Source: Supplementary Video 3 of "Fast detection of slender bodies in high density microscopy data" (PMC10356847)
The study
The authors build a neural network, trained only on simulated videos, that takes short clips of slender bodies and outputs the centreline of each body directly. Predictions are then linked from frame to frame into tracks. They apply it to low-resolution videos of Caenorhabditis elegans swimming at a range of densities.

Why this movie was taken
It is an example of a single worm in a track, described as "Following a single worm in a track". It is a single panel, a wide-field recording without fluorescence: worms appear as dark, thin bodies on a pale background. The view appears to be an enlarged crop that moves with the chosen worm. The grey-blue line appears to be the centreline predicted for that worm; other worms carry no line. The green bracketed numbers are not explained; they are probably the position in the full video, in pixels. A worm is about 2 original pixels (about 50 µm) wide. Strain, frame interval and scale bar are not given; many frames seem to be duplicates.

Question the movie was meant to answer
How do the position and body shape of one worm change over time among its neighbours, and how does the drawn line relate to that worm?

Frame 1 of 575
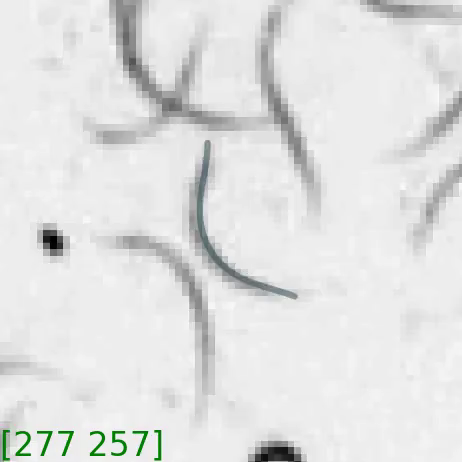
Each animal here is a *C. elegans* swimming by bending its whole body. From other work, body-wall muscle runs in dorsal and ventral bands beneath an elastic cuticle. Cholinergic motor neurons contract one side while GABAergic neurons relax the opposite side, and proprioceptive feedback helps pass each bend along the body, usually from head to tail. In water-like fluid, adults typically beat at about 2 Hz with a wavelength longer than the body, so swimmers often pass through C shapes. Drag is greater across the slender body than along it, which turns the travelling bend into thrust.

The movie tests whether one worm's posture and path can be followed among neighbours that cross and touch it. The tracked worm is now in a single open C, nearly straight toward both ends and most curved at mid-body. Muscle on the concave side is therefore probably shortened, although one posture cannot show the beat's direction or which end is the head. Its body passes very close to a neighbour curving the opposite way, while other worms overlap just beyond one tip. The predicted centreline captures the C but sits slightly toward its concave side at mid-body; its faint, tapering ends are the hardest parts to verify.

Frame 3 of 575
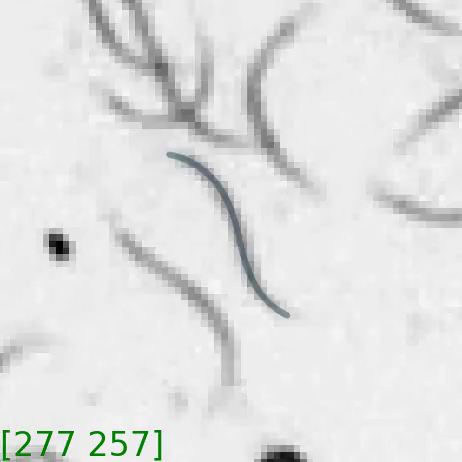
The tracked worm has begun the opposite half of its stroke: the end nearest the overlapping worms swings across first, and a new bend forms behind it. The original bend persists but shifts toward the far end, turning the C into a shallow S. The muscle band on the other side has therefore probably contracted in the leading half while the original side stays shortened further back. This sequence gives the wave's direction; if the worm is swimming forward, the end near the overlap is its head.

The mid-body sweeps away from the close neighbour while the worm's mean position hardly changes, as expected when one partial stroke mainly moves the body sideways. That neighbour straightens part of its own curve and stays separate, showing no sign of being dragged along. The centreline follows the reversal, but its small offset is no longer consistently on the concave side, and the leading tip remains faint.

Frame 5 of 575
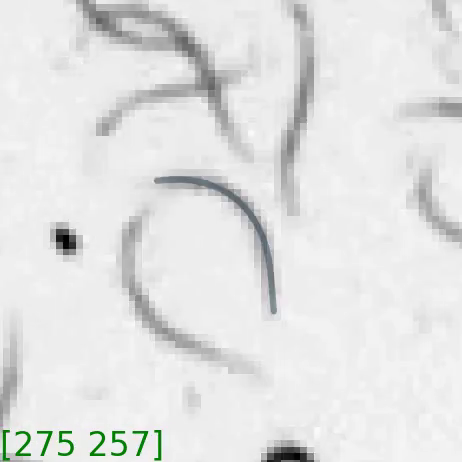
The tracked worm completes the reversal of its bend: the new curve deepens as it travels back from the end near the overlapping worms, while the old one is squeezed into the far end and disappears. The shallow S thus becomes a C opening opposite to the first, roughly half a beat after the start. Muscle on the newly concave side is now probably shortened along much of the body. The continued wave strengthens the reading that the leading end is the head, if the worm is swimming forward.

The close neighbour forms a C facing this one, with its own bend also running away from the overlap. Their middles separate as their leading tips approach without visible contact; so brief a match does not establish synchrony. Among the overlapping worms, one reverses its curvature while still crossing another, so they are probably not entangled. The centreline follows the new C, though motion may be blurring the leading tip.

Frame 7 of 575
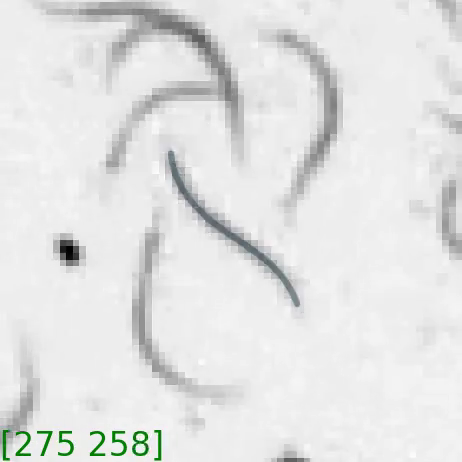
The tracked worm starts the return half of its stroke, again from the end near the overlapping worms. That end first straightens while the bend moves into the far half; then it curls to the opposite side, making an S that mirrors the earlier one. Muscle on the originally shortened side is probably contracting again near the front, while the other side stays shortened further back. Both half-strokes starting at the same end strengthens the reading of a head-to-tail wave and forward swimming. The beat is now about three-quarters complete, with mid-body swinging back toward the close neighbour but little net progress.

The neighbour briefly deepens its C before straightening its own leading half, so it trails the tracked worm by roughly a frame rather than matching it exactly. Among the overlapping worms, one draws its tip back across another and a second pair spreads apart, further evidence against entanglement. The centreline follows the new S, although its leading tip reaches into very faint signal.

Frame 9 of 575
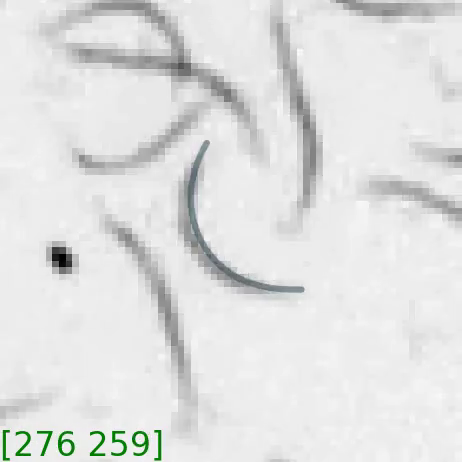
The tracked worm completes its return stroke. The old bend leaves the far end while the leading half curls further, then the new bend spreads through mid-body into a C like the one at the start. The posture has almost cycled in eight frames; at roughly 2 Hz, known from other work, that would be about half a second. Muscle on the concave side is probably shortened again along much of the body. The track position changes by only about a pixel on each axis over this interval, so most of the motion is still lateral.

The close neighbour straightens, then bends the opposite way, restoring the back-to-back arrangement without visible contact; shared timing could reflect similar beat rates rather than coupling. Among the overlapping worms, the nearest reverses curvature freely, although the end that met another worm stays faint and close to it. It is therefore not held rigidly, but a clean separation cannot be seen.

The centreline again lies toward the concave side at mid-body, and its leading end extends into barely detectable signal, so curvature there is least certain.

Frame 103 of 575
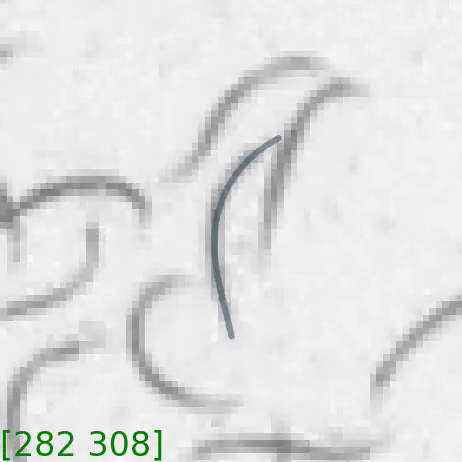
The tracked worm is still swimming with the same gait and has now made real headway. A bend still starts at the leading end, runs back and reverses about every eight to nine frames, so alternating dorsal and ventral muscle contraction probably continues, with the rhythm quickening slightly from about nine frames per beat at first to nearer eight. If the bracketed numbers are position, it has travelled roughly 1.2 mm, about one and a half lengths of its drawn centreline (about 0.8 mm). That is only about 0.11 mm per beat over some eleven beats: small gains add up while the sideways strokes cancel, as expected for drag-based thrust.

The worm has new neighbours. During the latest beat its trailing end overlapped one worm, then swung free as that neighbour curled away, while its front and middle repeatedly met another alongside. The wave passed through both encounters without stalling, so contact, or merely crossing at different depths, did not trap it. The centreline stayed with this worm, but its trailing tip was ambiguous where the bodies merged.

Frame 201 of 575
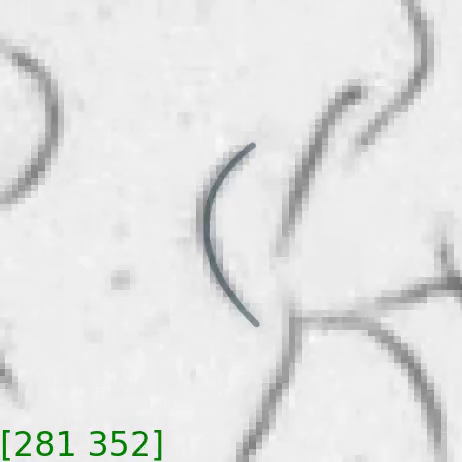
The tracked worm is still swimming with an unchanged gait, and its thrust now has independent support. A small speck in the medium slips tailward past the worm by about five pixels during the last beat, matching the change in the bracketed numbers, so those are very probably position. Each bend starts at the leading end and runs back, opposite to travel, and the C returns after eight frames. Since frame 103 the worm has gained about 44 pixels, or 1.1 mm, still under four pixels per beat. Known reversals are usually brief, so such sustained progress makes the leading end very likely the head.

The worm has entered more open fluid. One neighbour lies alongside, and the worm's mid-body swings close to it without visible overlap. That neighbour does not regain its starting shape in the same eight frames, which argues against coupled beating here.

The centreline follows every phase, although it sits slightly off the body during the rapid return swing.

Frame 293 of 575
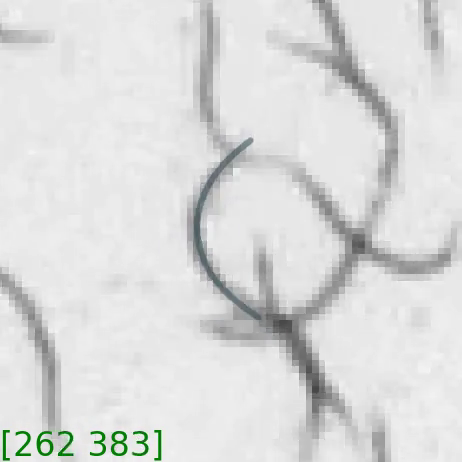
The tracked worm has swum into a crowd, but its motor rhythm persists: each bend still starts at the leading end, runs tailward and reverses, about every 8.3 frames over the interval. It has gained about 0.9 mm over eleven beats, a little less per beat than before. Its path has begun to bend, turning by roughly 30° toward one side, but that curve is too shallow to hide much distance. Drag or contact in the crowd is a possible cause of the smaller stride, though nothing here measures either.

Neighbours overlap its front and middle repeatedly in the second half of the interval, and its middle and rear through most of the latest beat, without stopping the wave. Proprioceptive coupling along the body probably tolerates these encounters, or the worms cross at different depths. Ahead, a tightly curled neighbour unrolls toward the leading tip and overlaps it as the C re-forms, but the worm does not visibly recoil.

The centreline follows the front well, but mid-beat its tail end slips into the gap between merged bodies. Tail curvature and small backward jumps in position are therefore unreliable here.

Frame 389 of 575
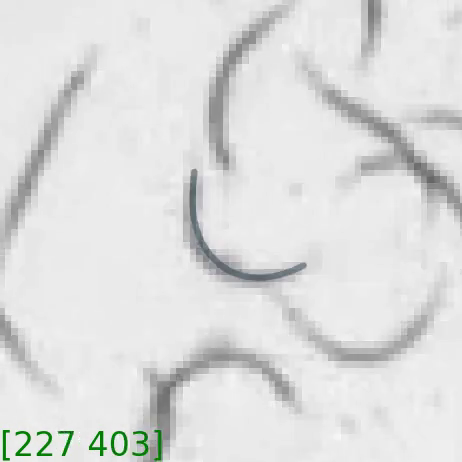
The tracked worm has swum out of the crowd with its gait intact: each bend still starts at the leading end and runs tailward, giving an S, a C, then the mirrored S and C. The worm nearly holds each C before whipping through the reversal. Successive images differ, so this is not just a repeated frame; it fits an oscillator that slows at peak curvature, as modelled for *C. elegans* forward locomotion, where straightening is faster than bending (PMC8560089). The starting S has not quite returned after eight frames, and beats average nearly nine frames over the interval.

Since frame 293 the worm has gained about 1.0 mm. That pace is only marginally faster than in the crowd, so it is weak evidence that crowding had slowed it. Its direction of travel has turned by roughly 40° toward the same side as before, so the tilt of its C reflects a real, gradual change of heading.

The tail meets a neighbour early in the stroke, then swings free; another worm's end passes beside the head without triggering a visible reversal. The centreline follows each phase, lying slightly inside the final C, but its tail tip is ambiguous during contact.

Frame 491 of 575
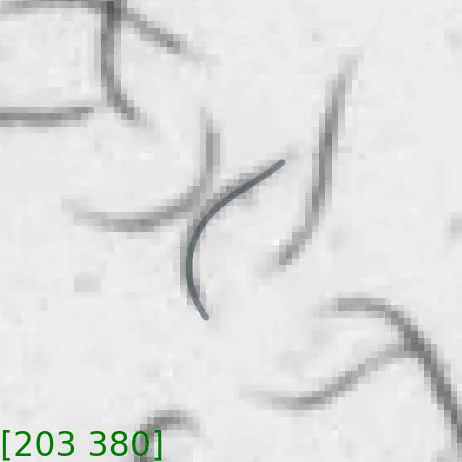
The tracked worm has made its sharpest turn so far. Its direction of travel swings by roughly 75°, most of it in the first half of the interval, always toward the same side and without a reversal. The bends became lopsided: those concave toward the inside of the turn reached about 140–160° of total bend, against about 90–110° before, while opposite bends became shallower in the second half. Muscle on the inner side has therefore probably shortened more or for longer, which would steer the body.

The beat also slowed to about ten frames, while neighbours nearby still cycled in roughly nine to nine and a half. The worm gained only about 0.8 mm in a straight line, or 1.0 mm along its curve, the slowest pace so far; its advance per beat along the path is nearly unchanged, so slower beating accounts for much of the loss. For most of the interval a neighbour's end lay against or across the middle and rear, and it lies there again in the latest beat before separating. That contact could load the body and bias its bends, but the timing alone does not prove it.

Each bend still starts at the leading end and passes the neighbour. The centreline keeps this worm, but tail curvature is uncertain where the bodies merge.

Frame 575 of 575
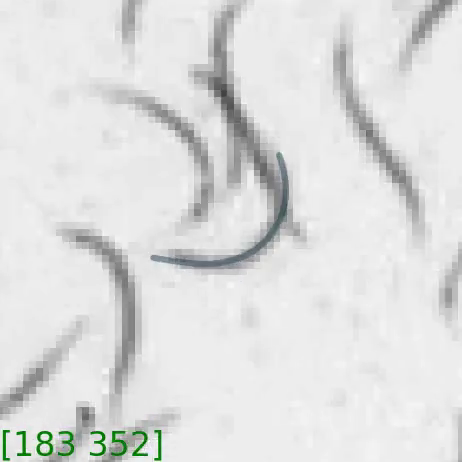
The tracked worm ends the movie still swimming forward. It has gained about 0.9 mm in 84 frames, a better pace than in the previous interval. Its beat has quickened again to nearly nine frames on average, while its advance per beat along the path is about the same. Beat period therefore accounts for much of both the earlier slowing and this recovery. The deep one-sided bends have also gone, and the path is nearly straight.

Mid-interval the head ran into the end of a neighbour and overlapped it for many frames. Rather than reversing, the worm kept beating and moved across it, so that the crossing shifted from head through mid-body toward the rear. In the latest beat a neighbour still lies across the rear, and specks slip tailward by only about two pixels; added drag, a phase difference or position error could account for that small gain. Both half-strokes pass, so the neighbour does not trap the worm. Another's tip nears the mid-body, then swings away without disrupting the stroke.

The centreline keeps this worm's identity through the crossing, but its tail tip ends in very faint signal beside the neighbour. Summed straight steps give roughly 6.0 mm travelled, with no sustained reversal or pause.

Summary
A swimming *C. elegans* moves by alternating dorsal and ventral muscle contraction. From other work, cholinergic excitation and opposite-side GABAergic inhibition, coordinated by proprioception, pass each bend along the body. This movie shows only the resulting motion. By about frame 9 the worm completed its first C–S–C beat, and in every interval to frame 575 bends start at the leading end, very likely the head, and run tailward. The beat takes about nine frames at first, just over eight mid-movie, about ten between frames 389 and 491, and nearly nine at the end.

Because drag is greater across the body than along it, sideways strokes largely cancel while small forward gains add up, about 0.1 mm per beat. The worm passed through contacts or crossings, including near frames 103, 293, 389–491 and 575, without becoming trapped. Summed straight steps give about 6.0 mm, roughly eight centreline lengths, but start and end are only about 3.3 mm apart because its path curved.

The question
The movie answers this clearly for position and the overall bending cycle, and partly for fine shape and the line's accuracy. Frames 1–9 show about one full beat; later frames show the same gait as the worm advances among changing neighbours. Specks slipping tailward support reading the numbers as position. The line keeps this worm's identity through the crossings examined, and position never jumps by more than a few pixels between frames. It is not exact: at mid-body it tends to lie slightly inside the bends, and tail curvature is unreliable where bodies merge (293, 491, 575). Without a scale bar or frame interval, real speed and frequency remain uncertain.

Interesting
The worm's path turns one way: its average heading rotates by roughly 145° between frames 1–103 and 389–575. About half of this falls in frames 389–491, when bends toward the inside of the turn are clearly deeper than the opposite ones; no such clear whole-body bias accompanies the gentler turning before. *C. elegans* can also curve gradually without reversing (PMC4653917). I am confident of the turn and the late asymmetry, not of their cause: intrinsic steering, flow and neighbours are all possible. Compare bend asymmetry with turning in isolated worms, using tracer particles to measure flow.

Progress was slowest between frames 389 and 491, even along the curved path. Advance per beat was nearly unchanged, so the slower beat explains much of the loss. Neighbours kept cycling in roughly nine to nine and a half frames, which argues against a change in recording speed. A neighbour lay against this worm's middle or rear for most of that time. Mechanical load is a plausible cause, and the pair may have influenced each other's timing, but locking is not established. Track both worms' curvature before, during and after contact, in many pairs.

The bending wave survives apparent contacts, including a head-on meeting with a neighbour around frames 514–532, with no visible reversal. Gentle body touch normally evokes avoidance through MEC-4-dependent touch neurons (PMC7010410). The motor circuit may tolerate light load, touch responses may be weaker during swimming, or the worms may cross at different depths. Confidence in any mechanism is low. Use shallow chambers with depth-resolved imaging, and compare touch-receptor mutants such as *mec-4*.

